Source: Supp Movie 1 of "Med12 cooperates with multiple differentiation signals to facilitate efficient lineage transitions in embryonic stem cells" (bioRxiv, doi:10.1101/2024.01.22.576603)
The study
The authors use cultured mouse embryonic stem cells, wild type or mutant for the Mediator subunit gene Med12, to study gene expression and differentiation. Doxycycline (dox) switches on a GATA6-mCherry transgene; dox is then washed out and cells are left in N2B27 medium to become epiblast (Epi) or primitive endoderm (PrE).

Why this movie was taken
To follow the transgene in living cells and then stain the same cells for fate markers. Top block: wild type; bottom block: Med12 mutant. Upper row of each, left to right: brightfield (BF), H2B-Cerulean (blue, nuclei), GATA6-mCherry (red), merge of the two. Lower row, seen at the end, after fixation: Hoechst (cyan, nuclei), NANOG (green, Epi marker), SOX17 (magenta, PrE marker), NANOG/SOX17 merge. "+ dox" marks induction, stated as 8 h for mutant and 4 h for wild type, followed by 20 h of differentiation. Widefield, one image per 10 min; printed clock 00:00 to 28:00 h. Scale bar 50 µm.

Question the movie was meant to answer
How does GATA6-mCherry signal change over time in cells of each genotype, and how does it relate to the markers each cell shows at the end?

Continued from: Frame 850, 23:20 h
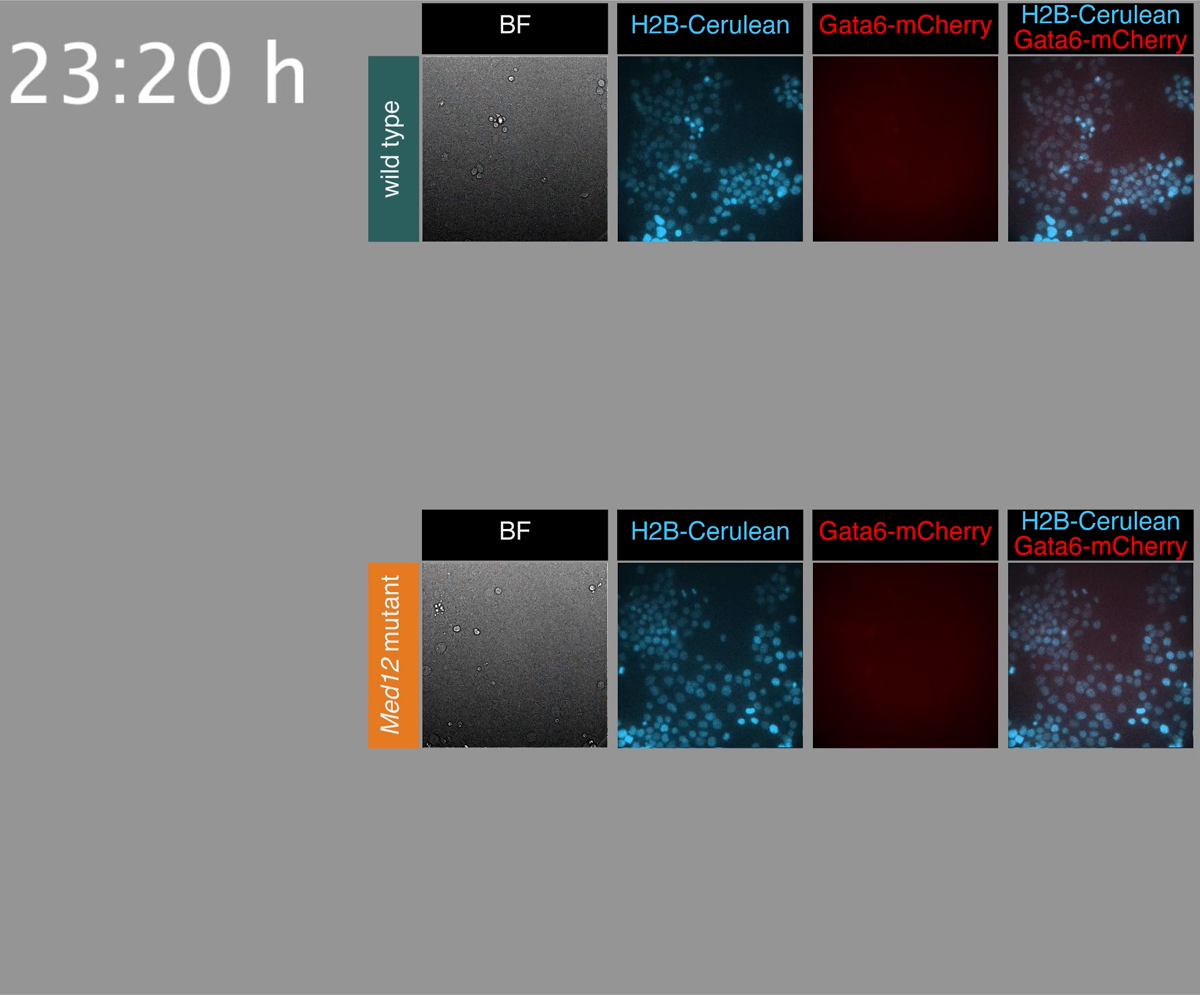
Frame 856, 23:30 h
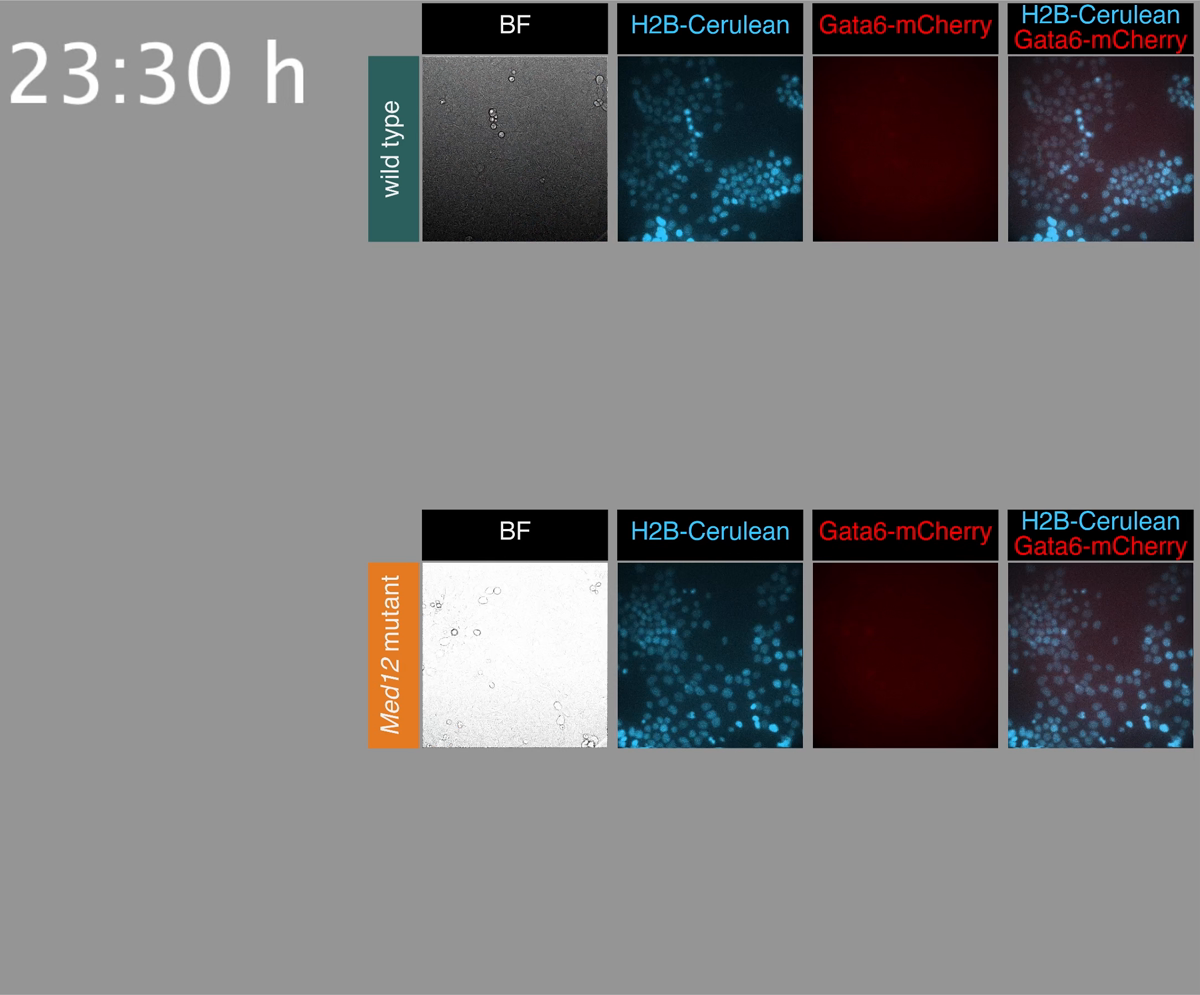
Both genotypes continue differentiating without detectable transgenic GATA6, since nuclear mCherry stays at background. Ten minutes is too short to reveal a fate change, but it does show individual cells acting.

Beside the mutant upper colony, two narrow, parallel H2B-bright bars about 16 µm apart become two compact spots, and paired round outlines now lie there in brightfield. Separating anaphase chromosome sets would look like this, so one cell may be finishing mitosis. A small, loose refractile cell had already reached this spot by 23:10, however, so part of the pair could instead be a detached or dying cell with condensed chromatin. The mutant's flat cells remain out of view because of focus and now overexposed brightfield, which does not mean loss.

In the upper wild-type colony, the refractile clump rearranges into a short chain, with small, intensely H2B-bright nuclei lined up alongside. Moving together this quickly suggests weakly attached cells. Their chromatin stays condensed without clear separation into daughters, as it has for well over an hour, so death is likelier than mitosis but unproven.

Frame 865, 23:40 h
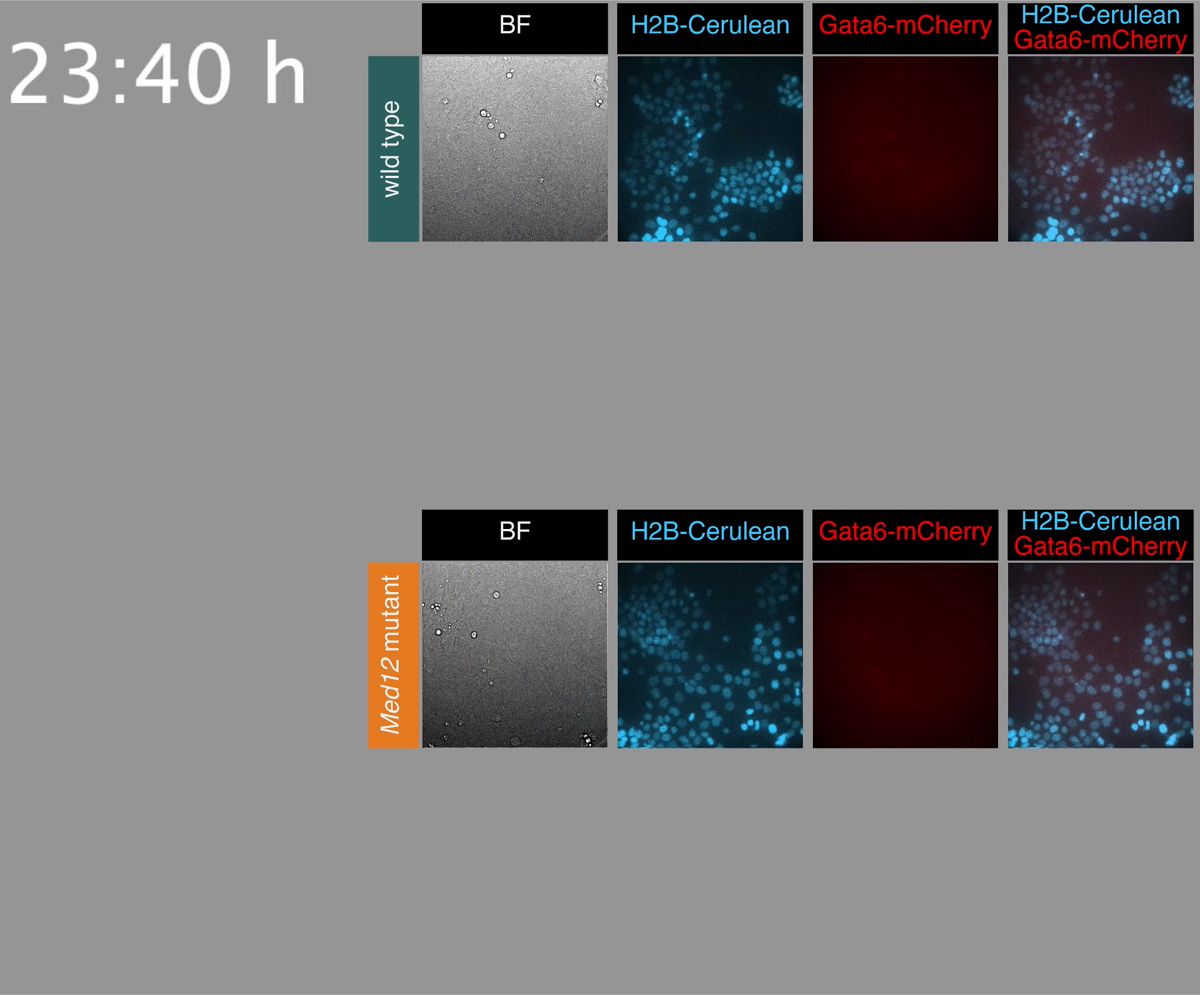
Transgenic GATA6 remains undetectable in both genotypes, since nuclear mCherry is still at background, so ten more minutes tells us nothing new about fate. What changes is a minority of rounded, loosely held cells above or among the settled ones.

In the upper wild-type colony, the short chain breaks into scattered refractile cells and smaller refractile fragments, and its small, intensely H2B-bright nuclei shift apart while surrounding nuclei barely move. Repeated rearrangement with chromatin still condensed, and no clear pairs of daughter nuclei, makes dying or detaching cells more likely, although cells in mitosis also hold on weakly.

Of the mutant pair beside the upper colony, one refractile cell with one compact H2B spot remains and has shifted slightly, while a dim, rounder nucleus now sits where the second spot was. One daughter may have flattened and decondensed while the other still rounds up, which would fit a division; the bright cell could equally be a loose, dying one passing over an unrelated nucleus. Rounded mutant cells also change position over the nearly static nuclear layer, consistent with loose attachment.

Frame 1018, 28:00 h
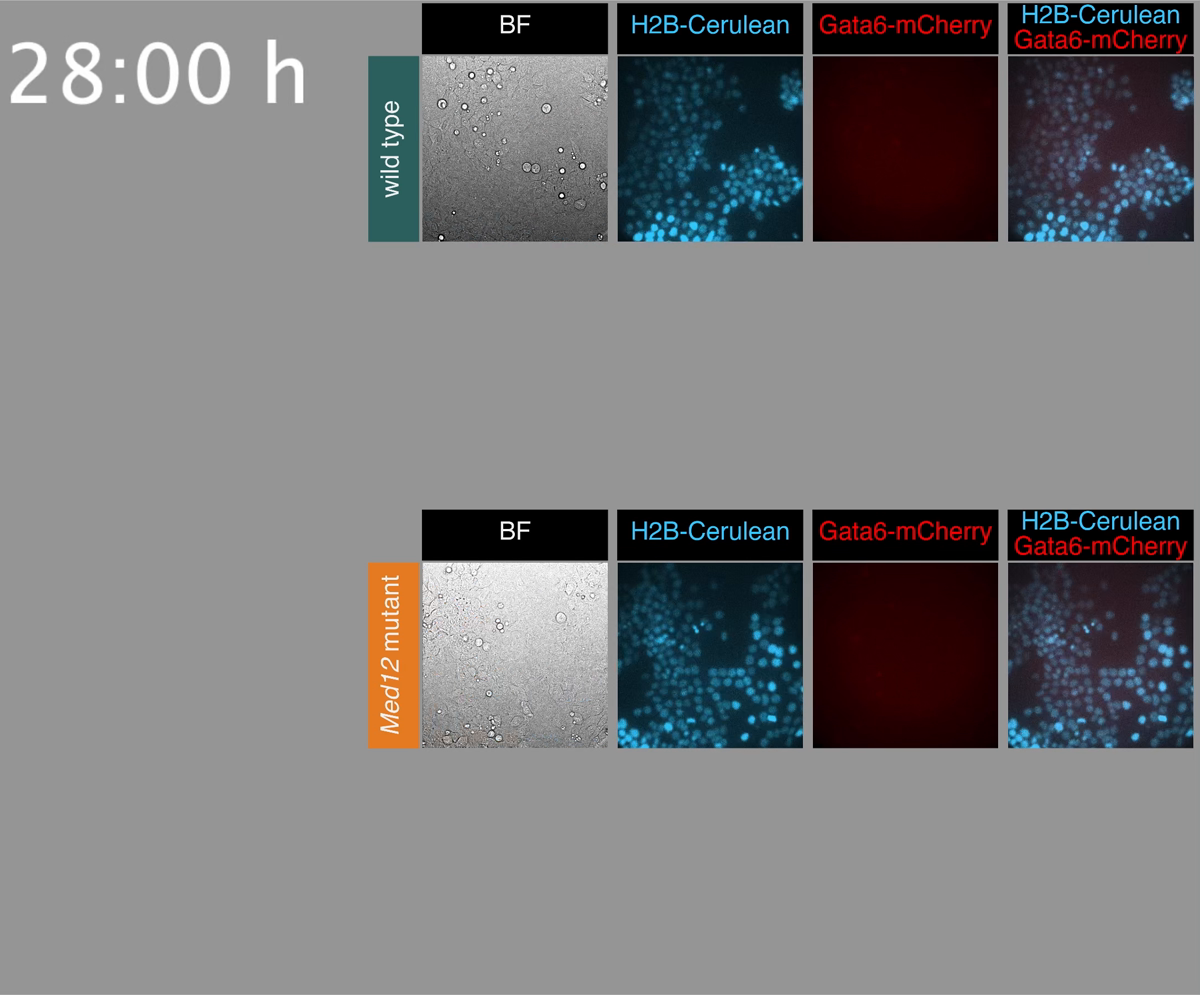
Both genotypes reach 20 h after washout with no detectable nuclear GATA6-mCherry. The transgene therefore stayed off throughout this interval, and any SOX17 found after fixation would have to be maintained largely by the cells' own network, probably including endogenous GATA6. The live reporters still cannot show which cells have made that choice.

Wild-type cells keep spreading: the larger colony loses its compact outline and its nuclei now nearly join those below, where a bright clump has opened into separate nuclei. The small, intensely H2B-bright nuclei of the upper colony break into fewer, smaller bodies, leaving about two by 25:50 while the surrounding nuclei remain, so those cells most likely died. Elsewhere a wild-type cell divides: at the edge of the right-hand colony two large, touching round cells with two compact H2B masses appear by about 27:40 and are still paired at 28:00.

Med12 mutant cells also keep cycling: below the upper colony, two narrow H2B bars at about 26:50 become two separate compact spots beside paired round cells by 27:00. The bright chromatin beside the upper colony at 28:00 is probably something else. A refractile cluster with condensed H2B bodies, present in the group across the open area since at least 25:50, appears to drift across that gap, roughly 110 µm, between about 26:50 and 27:50. Such movement fits loose, dying cells better than separating chromosomes. The open area persists, so filling-in is incomplete.

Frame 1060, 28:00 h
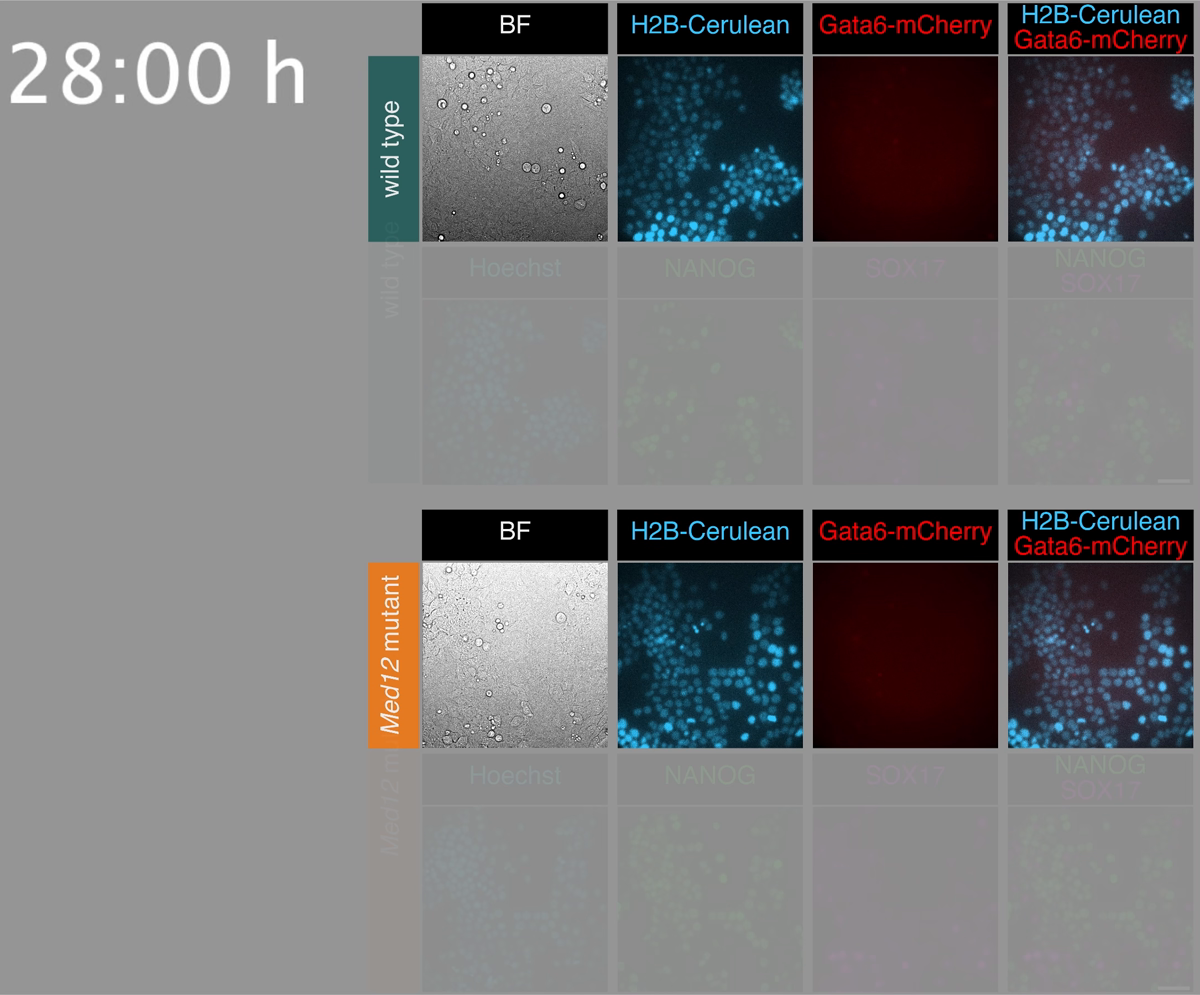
No biological time passes here: the live cells stay at 28:00 h, transgenic GATA6 is still undetectable, and the fixed, stained cells are only beginning to fade into view. What they add is a first hint that both genotypes contain cells in different states. The Hoechst-stained groups match the final H2B-Cerulean layout to within a few micrometres, so much of the population kept its position through fixation and fate can be compared with live history, at least by region.

NANOG appears in scattered nuclei of both genotypes, suggesting that some cells kept or regained the epiblast programme after the GATA6 pulse. SOX17 is hinted at across patches of the wild type; in the mutant it is clearest in a group at the lower edge, with fainter hints of single cells at the sides. If this holds at full contrast, fewer mutant cells in this field switched on endoderm genes, which could reflect either the weaker, slower GATA6 pulse or a poorer response to it. The images are still too faint to judge levels or overlap.

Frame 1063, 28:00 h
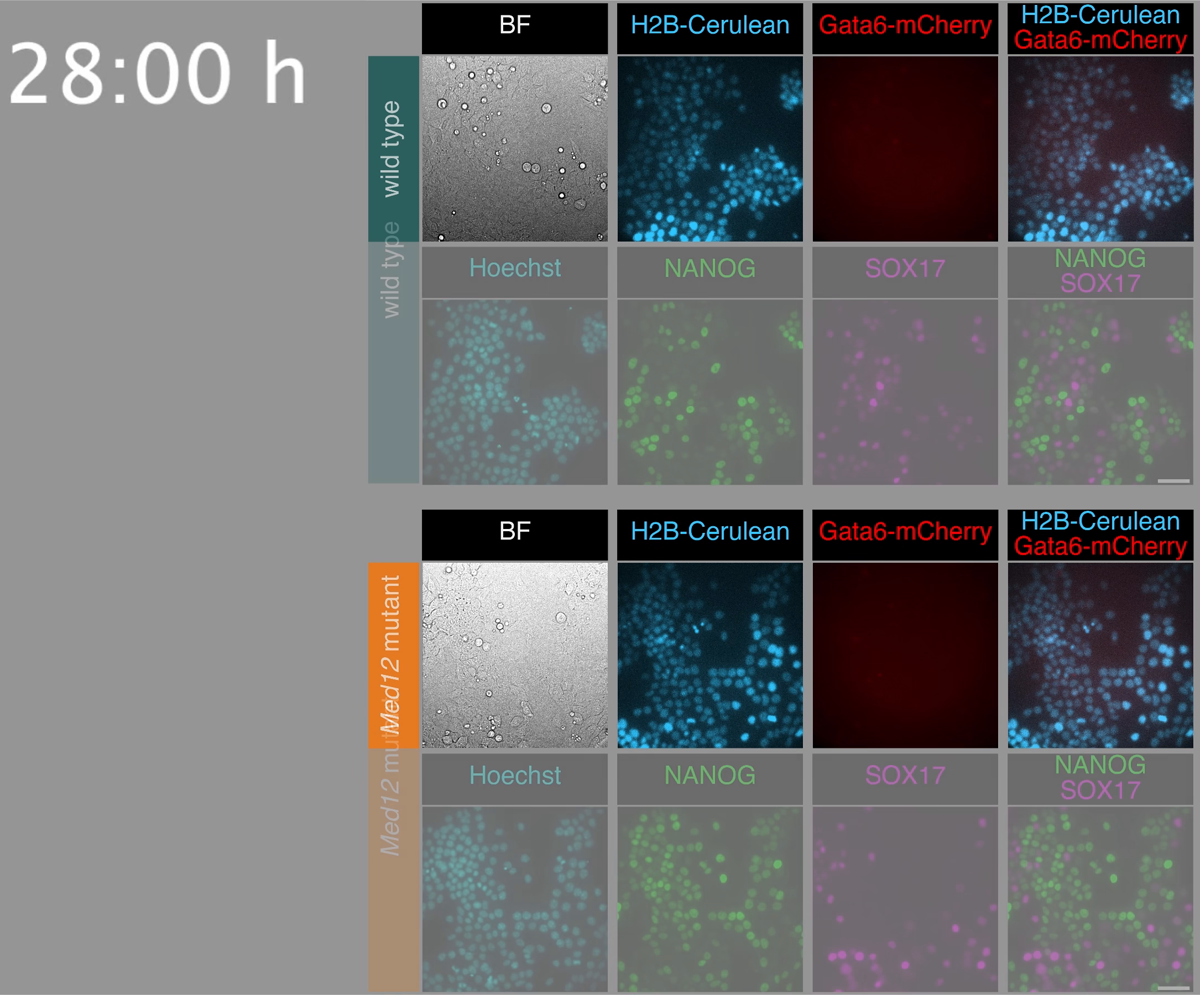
No biological time passes, but the stained cells are now clear enough to show that both genotypes have split into different states. NANOG and SOX17 mostly mark separate nuclei, often side by side, consistent with the two programmes repressing each other. Nearly all visible wild-type cells received GATA6-mCherry, yet many nuclei are NANOG-positive and others SOX17-positive, so receiving the pulse did not by itself fix fate. In related ES cells, GATA dose sets a threshold when cells decide alone (PMC4689219), while short-range FGF4 signalling can hold the proportions steady over a wide range of doses (PMC8602943); either could operate here. Many Hoechst-stained wild-type nuclei show little of either marker: they may be in transition, or epiblast-like cells lowering NANOG in N2B27.

Mutant SOX17 is strongest along the lower edge and also marks scattered cells at the sides, including the outer margin of the upper colony. Med12 loss therefore does not abolish endoderm differentiation. NANOG nonetheless fills much of the upper colony and the central chain. The upper colony held some of the brightest mCherry early on, so absence of a pulse cannot be the whole reason; a weaker response to GATA6, too small a dose, or cell mixing since then remain possible without cell-by-cell tracking.

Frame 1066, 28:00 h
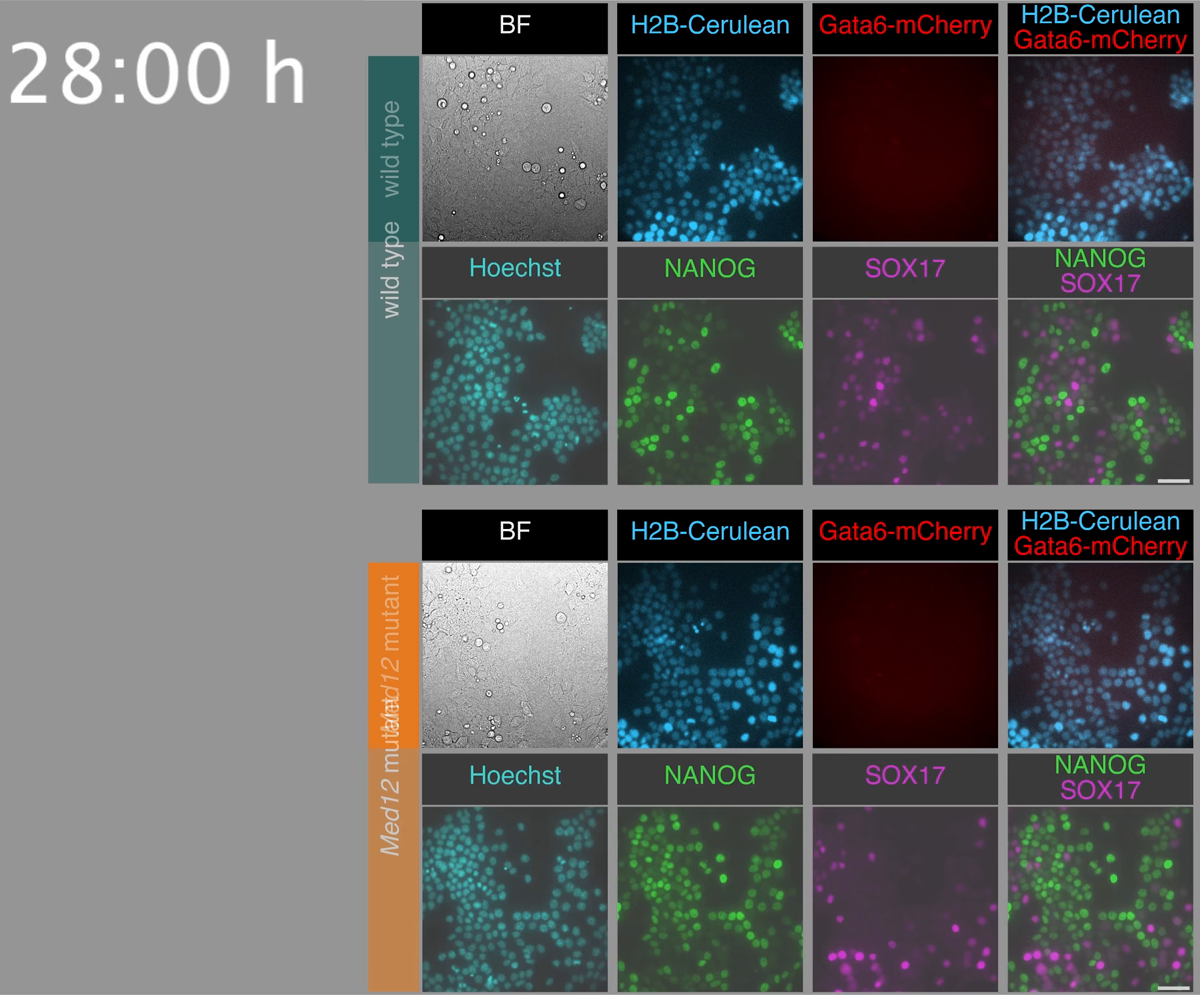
No biological time passes; the nearly full-contrast stain now lets marker levels be compared, with transgenic GATA6 undetectable in the live images. Wild-type cells are graded rather than simply split: a few nuclei in the central colony carry strong SOX17, while many others there and in the right-hand colony are dim. The dim cells may have started their endoderm programme later, or be failing to sustain it without the transgene. NANOG also ranges from bright to barely detectable, often between neighbours, which fits mutual repression plus local signalling better than a shared response of whole colonies.

Mutant cells look different: NANOG is moderate and fairly even across much of the upper colony and central chain, where SOX17 is largely absent, yet SOX17 is strong in several cells along the lower edge. Some mutant cells can therefore reach high SOX17, so the main difference in this field may be how many cells commit. Unequal GATA6 input remains an alternative to weaker responsiveness, and the low-marker cells are more obvious in the wild type.

